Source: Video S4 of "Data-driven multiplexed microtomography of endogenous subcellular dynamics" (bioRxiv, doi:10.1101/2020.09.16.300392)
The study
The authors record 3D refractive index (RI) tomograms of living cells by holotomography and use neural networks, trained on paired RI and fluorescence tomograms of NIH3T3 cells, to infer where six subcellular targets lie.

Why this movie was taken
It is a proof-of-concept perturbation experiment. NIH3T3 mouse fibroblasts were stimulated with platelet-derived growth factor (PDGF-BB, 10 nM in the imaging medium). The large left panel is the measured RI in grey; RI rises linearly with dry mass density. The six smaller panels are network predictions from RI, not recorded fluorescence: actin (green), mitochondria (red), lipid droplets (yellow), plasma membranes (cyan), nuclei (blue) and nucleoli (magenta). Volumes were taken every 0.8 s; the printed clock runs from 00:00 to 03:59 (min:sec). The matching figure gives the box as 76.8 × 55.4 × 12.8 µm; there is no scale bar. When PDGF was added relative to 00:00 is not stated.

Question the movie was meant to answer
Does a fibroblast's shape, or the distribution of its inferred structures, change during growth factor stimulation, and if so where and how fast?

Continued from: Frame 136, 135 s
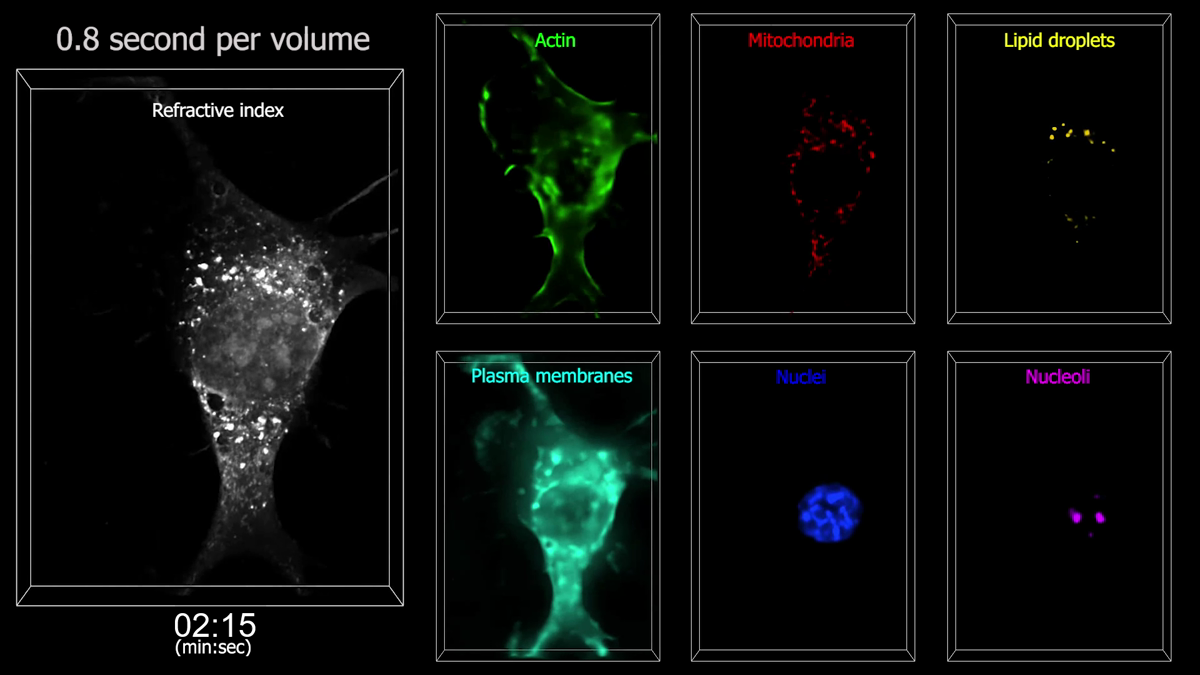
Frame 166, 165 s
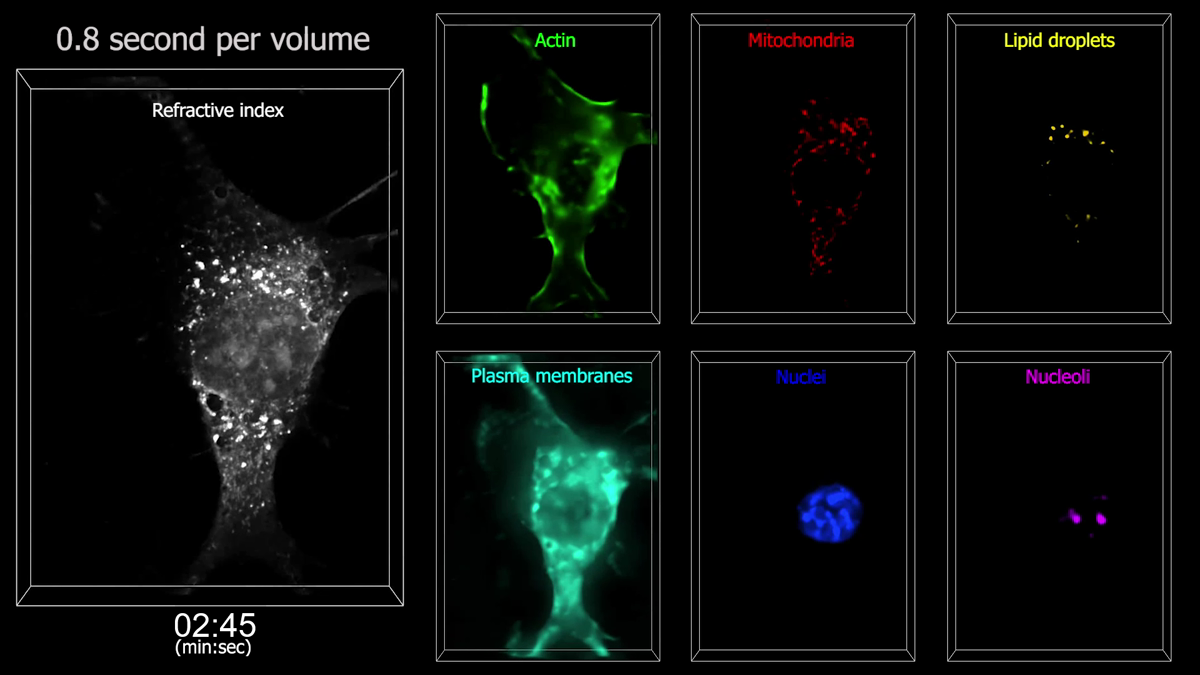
The fibroblast stops extending its first lobe and begins to thicken its edge. Two small RI patches grow at the outer margin, from near background to a clear signal, beside an inferred actin line that becomes nearly continuous. The line keeps its position and the predicted membrane edge stalls near its furthest extent, while the hooked segment near the body shrinks to a dot. Dry mass collecting at a stalled, actin-rich margin could mark a sheet starting to lift or fold, as when protrusion is not secured by new adhesions. PDGF-driven Rac–Arp2/3 assembly could feed it, though that is not shown.

The second lobe continues to fill: its RI rises until about 155 s and then levels off, and the body at the base of the stalk is now about 13 µm wide, compared with 11–12 µm before imaging resumed. Between two of the processes opposite the stalk, a notch that had deepened also starts to regain RI, hinting at a web spreading across it.

The stalk keeps its narrow waist, and inferred actin lines both concave sides, so tension there probably persists. Granules, the nucleus and the two main nucleoli hold position, and inferred mitochondria vary only slightly. The response is at the thin edges but at more than one site.

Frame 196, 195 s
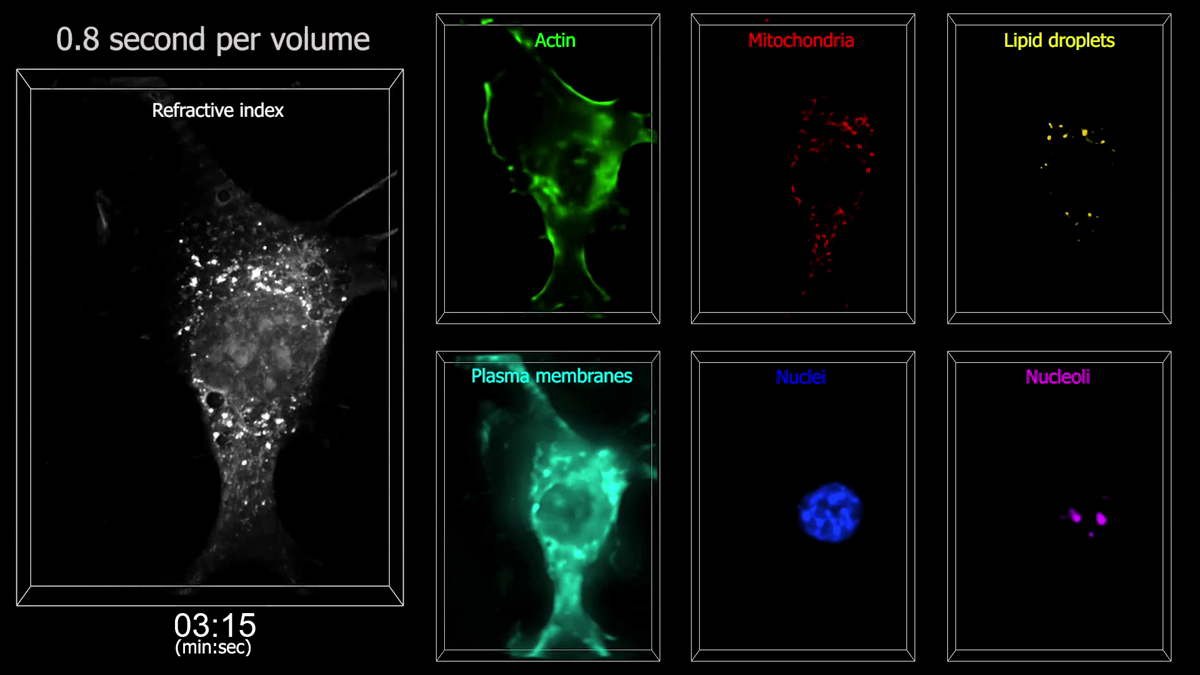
The fibroblast's first lobe folds at its margin and is drawn back. The two RI patches merge into a narrow curved ridge about 6–7 µm long, whose RI contrast roughly triples, peaking near 190 s. Meanwhile the ridge's stalk-side part moves about 1 µm toward the body, the inferred actin line moves back by about 0.7 µm and the predicted membrane edge by about 1 µm, at roughly 2 µm/min. Measured RI and both predictions agree, so this is very probably a peripheral ruffle: an edge that has lifted and is moving rearward. Linear ruffles in other cells fold back toward the cell centre in this way (PMC11507850), and fibroblast lamellipodia require Rac (PMC3817791). Spontaneous ruffling is not excluded.

Elsewhere the cell keeps spreading. The second lobe, beside the base of the stalk, enlarges slightly with its RI web in place, and the notch between two opposite processes continues to fill with thin, low-RI material.

The broad process beside the first lobe is now a thin strand, with its vacuole resting at the base. Granules at the nuclear pole facing the lobe shift modestly, perhaps as the thick body settles. The stalk's waist, the nucleus and the two main nucleoli hold.

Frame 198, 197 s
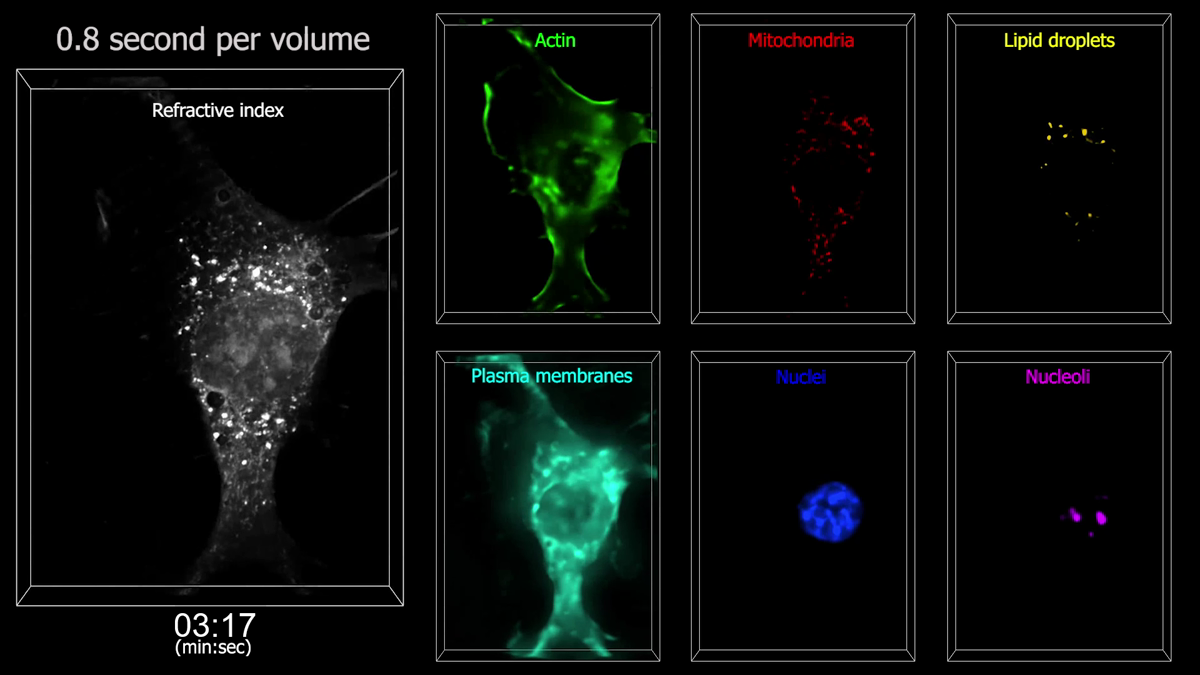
The fibroblast does not visibly reshape in these two seconds, about two or three volumes. The RI ridge on the first lobe stays in place with its inferred actin line alongside, so the measured fold and the prediction still agree from volume to volume. Even a brisk ruffle, moving at several micrometres per minute, would travel only a few tenths of a micrometre in this time.

Small changes in the actin spots along the flank, the fragments between the stalk's corners, the dot-like mitochondria and the dimmer lipid droplets at the stalk-side nuclear pole occur while RI granules there hardly move. They coincide with a brief dip in RI across the whole body, so a small axial shift explains them better than actin turnover, fission or lipid use. The stalk's paired actin bundles, the nucleus and the two main nucleoli hold. The possible PDGF response remains at the thin margins, in the folded first lobe and in the sheets on the opposite flank and between the processes.

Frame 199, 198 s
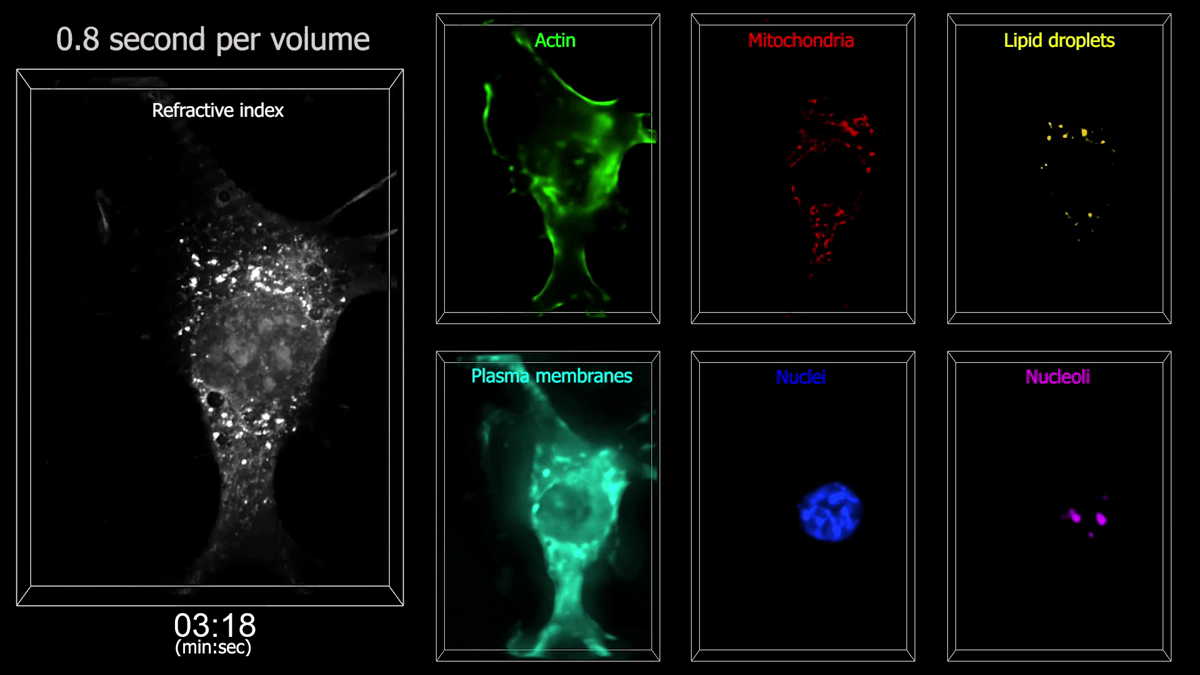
The fibroblast does not visibly reshape in this one-second step, about one volume. The RI ridge on the flank lobe, the granules, the vacuoles and the nuclear outline all stay in place, which fits an anchored cell whose edge could move only a small fraction of a micrometre in this time.

Inferred mitochondria nevertheless fill in along the nuclear rim and join into short threads there, while RI granules around the nucleus do not shift. Fusion or transport would not rebuild so much of the network in a second, so this is probably changed detection, and it supports reading the earlier dot-like pattern the same way. Inferred actin along the lobe's outer line dims slightly while the RI ridge beneath persists, so the dimming need not mean disassembly. Actin beside the nucleus, on the side away from the lobe, brightens a little, also without an RI counterpart. Neither change adds evidence for or against a PDGF response.

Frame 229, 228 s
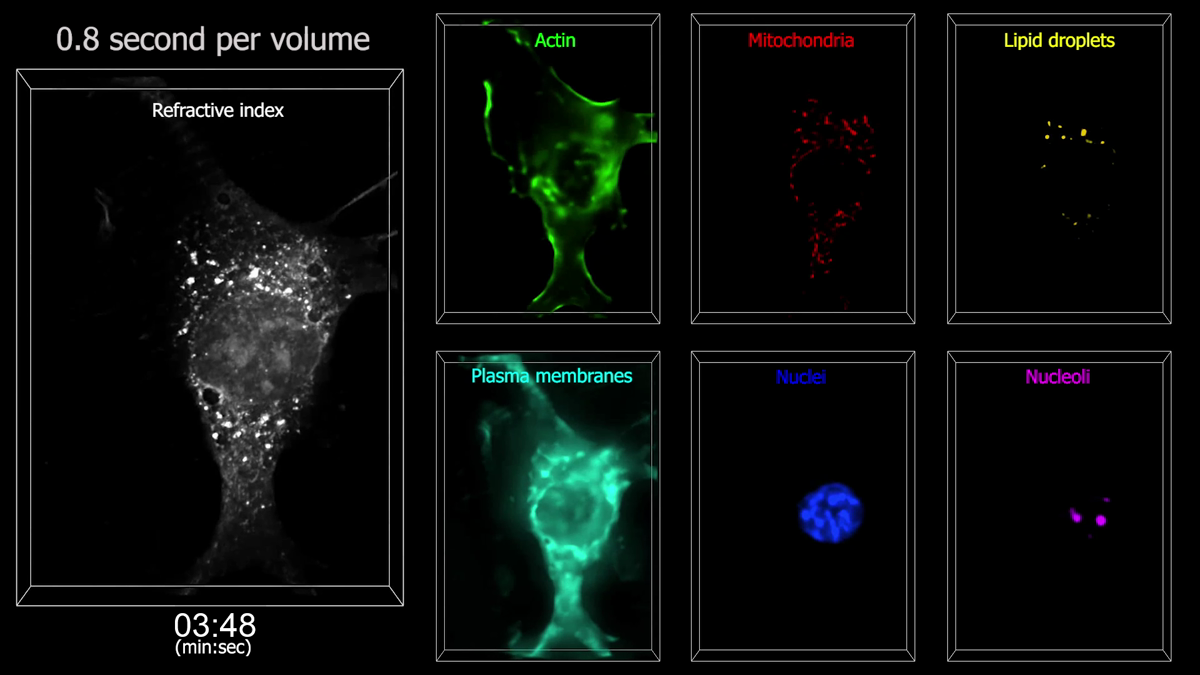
The fibroblast keeps its ruffle-like fold on the first lobe while continuing to spread on the other side. The RI ridge holds its length but loses about a third of its contrast and drifts only slightly further toward the body, as though the fold is settling. Inferred actin beside it runs further back toward the body as a thin, broken line.

Beside the base of the stalk, the second lobe's predicted area grows from under 30 to roughly 35–45 µm², inferred actin forms short branched spurs there, and the dense edge of the body moves out by a few tenths of a micrometre. The notch between two opposite processes is now spanned by a thin RI web. These are real, if modest, gains in spread area, so the cell as a whole is broadening although the first lobe is not.

Inferred actin over the nucleus opens into a ring-like pattern, most clearly in the last 10 s, as predicted membrane brightens around the nuclear rim. RI and inferred mitochondria dip together across the body from about 222 s, so a slight axial shift or settling explains these joint changes better than separate remodelling.

The stalk's paired actin bundles sharpen and its waist holds, so its remaining adhesions probably still bear tension. The nucleus and two main nucleoli stay put.

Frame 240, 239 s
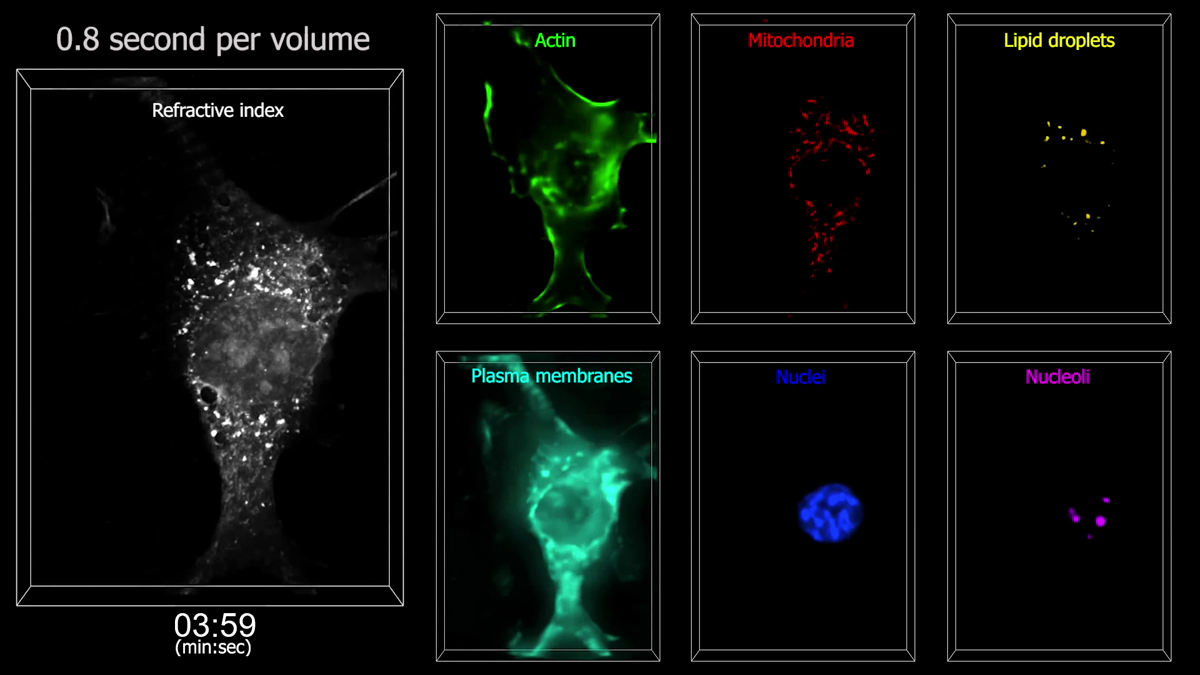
The fibroblast ends the recording with a folded margin on one flank and new thin sheets elsewhere. Inferred actin traces the first lobe almost continuously, from the outer ridge back to the body, while the measured RI ridge persists, a little fainter and almost stationary. A standing peripheral ruffle fed by Rac–Arp2/3 assembly remains plausible.

On the opposite flank, inferred actin extends outward as a short branched spur over the second lobe, and the body at the base of the stalk is now about 14 µm wide. Its edge on that side has moved out by about 2 µm since imaging resumed. The web between two opposite processes holds. No closed, ring-shaped dorsal ruffle appears; PDGF-BB produced those after about 3–6 min in other cells, and in only some of them (PMC7653911), so this recording may simply end early.

Mitochondria, small lipid droplets and minor nucleolar spots fill in late, and granules at the lobe-facing pole regain RI contrast. This joint recovery supports a small axial shift over organelle remodelling.

The stalk keeps its waist, but one of its corners no longer carries the foot it began with. Within roughly three and a half minutes of PDGF by the clock, the changes lie at thin edges at several sites; one cell cannot separate them from spontaneous activity.

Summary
The fibroblast is a polarised, tension-bearing cell held stretched between a stalk and opposite processes. From 0 to 31 s its overall shape held, but a faint lobe on the granule-rich flank was already rounding and a vacuole was already moving inward; the PDGF card appeared at 32 s. In fibroblasts generally, PDGF receptors signal through PI3K and Rac to Arp2/3, building lamellipodia and ruffles within minutes. Here, four edge changes followed. A second thin lobe appeared beside the base of the stalk from about 52 s, with measured RI fibres from about 60 s, and grew to the end. One stalk corner withdrew its fan-like foot between 47 and about 110 s. The first lobe extended nearly 2 µm by 135 s, then stalled; an RI ridge formed at its edge from about 150 s, peaked near 190 s and moved about 1 µm rearward, as a peripheral ruffle would. From about 165 s a thin web also spread between two opposite processes. The stalk's waist, nucleus and main nucleoli held. Mitochondrial and lipid predictions fell and rose with whole-body RI, so they show no fission, fusion or lipid use.

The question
The movie answers partly. The fibroblast keeps its polarised layout but changes at several thin margins within 5–20 s of imaging resuming, and the changes continue for three minutes. The strongest evidence is in measured RI. The body's edge beside the second lobe advances about 2 µm between 47 and 239 s, compared with about 0.1 µm in the 31 s before PDGF, and the ridge forms only after PDGF. The corner's withdrawal is also measured; it was stable in the baseline and first moved during the unrecorded gap. The first lobe's extension is weaker evidence, since it rests on predictions and began before PDGF. No reliable organelle redistribution is shown apart from the vacuole. Causation is not shown: there is one cell, a 31 s baseline, no vehicle control, and an unknown true time of addition.

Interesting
1. One vacuole in the broad process beside the first lobe can be followed throughout. It travels about 10 µm toward the body, at nearly 2 µm/min before PDGF, 4–6 µm/min from 47 to 104 s, and more slowly afterwards, while the process loses RI. It existed before PDGF, so it is not a PDGF-induced macropinosome. The process may be draining into the body as its tension or anchorage changes. Confidence is high for the motion and low for the cause; microtubule or myosin inhibition, with a vehicle control, would test it.

2. Protrusion and withdrawal overlap: the stalk's corner lets go while the second lobe spreads nearby. Released adhesion could free membrane or lower tension that restrains protrusion, or both could follow from PDGF independently. Confidence is moderate for the timing and low for a link. Paxillin imaging with traction microscopy would test it.

3. The first lobe advances, stalls, thickens and folds back, whereas the second keeps its ground. A difference in adhesion beneath the two sheets could explain this. Confidence is low to moderate; imaging new adhesions under each lobe, with Rac or Arp2/3 inhibition, would test it. The predicted nucleus shows no consistent rounding once its outline is measured, so relaxed perinuclear tension is not supported.

